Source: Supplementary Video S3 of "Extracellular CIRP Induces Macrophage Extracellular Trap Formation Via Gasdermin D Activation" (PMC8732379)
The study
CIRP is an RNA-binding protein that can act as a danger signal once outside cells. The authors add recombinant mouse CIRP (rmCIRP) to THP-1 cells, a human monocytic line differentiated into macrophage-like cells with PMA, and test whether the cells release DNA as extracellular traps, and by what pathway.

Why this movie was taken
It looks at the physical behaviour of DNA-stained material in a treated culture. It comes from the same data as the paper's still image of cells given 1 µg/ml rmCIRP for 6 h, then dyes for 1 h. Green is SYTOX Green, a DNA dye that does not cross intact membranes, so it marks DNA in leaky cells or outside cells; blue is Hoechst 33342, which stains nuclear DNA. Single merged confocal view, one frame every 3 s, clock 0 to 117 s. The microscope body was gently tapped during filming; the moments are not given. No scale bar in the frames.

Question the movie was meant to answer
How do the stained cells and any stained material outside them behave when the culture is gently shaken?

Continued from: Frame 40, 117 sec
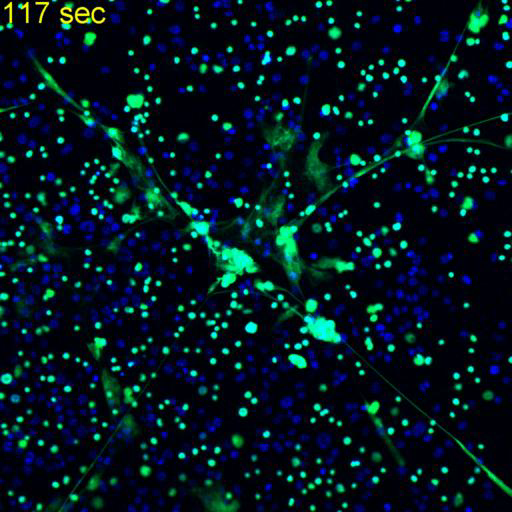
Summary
THP-1 macrophages here share the dish with a network of SYTOX-stained extracellular DNA, probably decondensed chromatin tangled with dead cells. Strands link clumps and seem to be held under light, uneven tension. The network rests through 21 s and is then shaken seven times, in the frames at 24, 33, 42, 48, 57, 75 and 102 s; in each, attached nuclei jolt together by up to about a third of their diameter, which probably marks a tap. The DNA moves much farther: the long strand swings about three nuclear diameters at 33 s and ripples at 24, 42, 57, 75 and 102 s, the thin strand opposite swings at 33, 75 and 102 s, and the arm to the far clump bends at 24, 48 and 57 s. At 36, 78 and 105 s that arm and the core still sway without a new jolt. Strands mostly straighten by the next frame, while core clumps sometimes settle a few seconds later, as at 84 and 111 s. By 117 s the main connections match those at 0 s. Scattered nuclei, leaky or intact, stay attached, and no Hoechst-only nucleus clearly gains SYTOX.

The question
The movie answers the behavioural question clearly. Scattered cells move only with the dish, whereas extracellular DNA sways, bends and springs back without visibly breaking or washing away. Frames at 24→27, 33→36, 57→60 and 102→105 s show strands bending and recovering; 42→45 s shows clumps doing the same. Comparing 0 with 117 s shows the network preserved.

The mechanics are answered only partly. Because each image is scanned line by line, structures scanned before a tap look falsely calm, and a wavy outline may partly record a swing over time. The 3 s sampling hides the true recovery speed, and returning medium may help the DNA back. How the DNA was released is not answered, since release precedes filming. This movie has no untreated culture, but the study's companion time-lapse does: at 7 h, SYTOX-stained area covers about 6% of its rmCIRP-treated field and about 0.6% of its untreated field, one field each.

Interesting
First, many leaky cells keep compact, round nuclei, while extracellular DNA gathers around a few hubs. Either most leaky cells die without releasing chromatin, or compact nuclei are a stage before release. The companion close-up favours the second for at least one cell: its nucleus becomes SYTOX-positive by 1.5 h, stays compact for about an hour, then spreads from 3 h. Later work also reports release from live macrophages (PMC12350110). Confidence is low for this culture; following many cells from CIRP addition, with membrane and histone markers, would test it.

Second, the arm to the far clump bends differently at each tap. At 48 s its attached material follows and a leaky nucleus beneath it does not; at 57 s the material lags behind. This cargo is probably loosely entangled rather than rigidly fixed, and need not be what bends the arm. Confidence is moderate. Controlled flow over strands with and without beads, using DNase to confirm that DNA bears the load, would test it.

Third, at 42 s two neighbouring core clumps are displaced first one way and then the other on nearly the same scan lines. The core probably swings as a unit and reverses within a fraction of a second, far faster than the frame interval. I am fairly sure of the shared reversal, less of its speed, since the scan time is not stated. Fast imaging with a motion sensor on the stage would separate dish vibration, fluid flow and elastic recoil.

